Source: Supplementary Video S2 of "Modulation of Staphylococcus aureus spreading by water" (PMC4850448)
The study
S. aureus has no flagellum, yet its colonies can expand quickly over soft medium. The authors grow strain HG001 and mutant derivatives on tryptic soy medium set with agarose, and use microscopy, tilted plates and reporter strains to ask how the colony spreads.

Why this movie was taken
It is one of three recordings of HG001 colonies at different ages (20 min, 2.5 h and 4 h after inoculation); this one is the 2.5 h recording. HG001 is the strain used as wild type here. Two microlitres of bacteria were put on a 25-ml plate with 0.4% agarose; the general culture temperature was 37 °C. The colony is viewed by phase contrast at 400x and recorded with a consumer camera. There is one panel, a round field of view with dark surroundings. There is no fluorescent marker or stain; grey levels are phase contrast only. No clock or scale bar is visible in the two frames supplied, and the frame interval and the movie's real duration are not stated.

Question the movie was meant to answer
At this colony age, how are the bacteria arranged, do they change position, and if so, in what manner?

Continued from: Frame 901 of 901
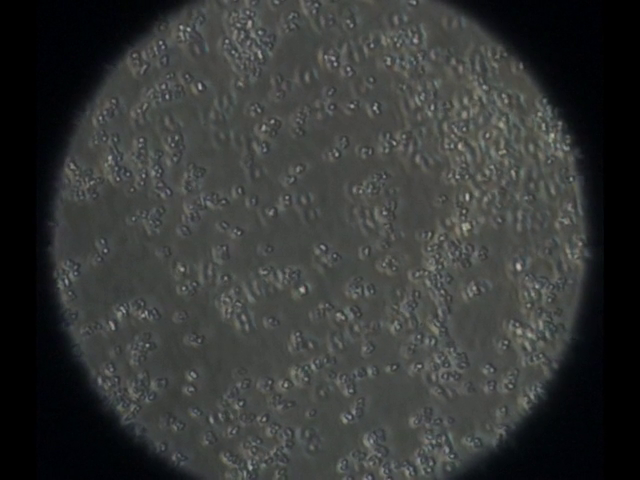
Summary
S. aureus* HG001 has no propeller, so a cell moves only when growth, Brownian motion, liquid flow or its support moves it. At 2.5 h the cocci lie singly, in pairs and in clumps of up to dozens, probably because daughters stay attached after division. Real time is unknown, so times are frame numbers. Two populations share the field. Most cells are sharp and drift as one sheet from frame 1 to frame 901, some 40 cell widths in total; the pace falls by about 15% and the heading turns by about 20 degrees. A smaller population of blurred, coccus-like singles, pairs and clusters stays in place as the sharp cells cross it. Of about 90 such objects, nearly all persist through the movie; they creep together by only about one cell width, some forty times slower than the sheet. Because the field edge and dust specks in the optics do not share that creep, the blurred shapes belong to the specimen. They are probably cells stuck to the agarose while the others float above. The sheet is not quite rigid: it shears by about 1% per 100 frames, which fits liquid flow and not plate drift. No cell is seen to change population. Growth pushing and independent motility are not evident.

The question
The movie answers this largely. Arrangement is clear: scattered singles, pairs and clumps with open medium between them, denser on one side (frame 1). Manner is clear: most cells change position together, in one general direction, keeping their spacing (compare frames 1, 241, 455 and 631; the central and large crowded-side clumps stay the same distance apart to within 1% from frame 1 to 497). They move relative to other cells on the same plate, so this is real transport, most simply drifting in surface liquid. The 20 min recording is a useful contrast: its cells show no shared displacement. The source of the flow, and any role for secreted surfactant, cannot be judged from this movie. Elsewhere, water ran out of HG001 colonies on 0.4% agarose plates tilted for 3 h [PMC7026375], so free water in the colony at about this age is plausible.

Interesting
First, a minority of cells, crowded on one side, resists a flow that carries the rest. They could adhere through surface proteins, or the liquid could be too thin there to lift them. Confidence is high that two populations slide past each other and moderate that the fixed one sits on the agarose. Focus through the depth with marker beads in the agarose, and compare mutants lacking surface adhesins.

Second, isolated pairs far apart keep their spacing with little jostling: after the shared flow is removed, a typical cell strays by only about an eighth of its width in 100 frames. This could mean that the air-liquid interface or a viscous film holds the floating cells. Confidence is high for the coherence and low for the cause. Track pair separations at a known frame rate, with tracer beads, and vary surface wetness.

Third, the flow slows slightly, turns, and has a gentle shear across the field without measurable spreading apart. This could reflect liquid moving outward with the colony, evaporation or tilt. Confidence is high for the pattern and low for the cause. Record several positions around the colony, level or tilt the plate, and compare a mutant lacking phenol-soluble modulins: radial motion would favour spreading, and one shared direction would favour tilt.

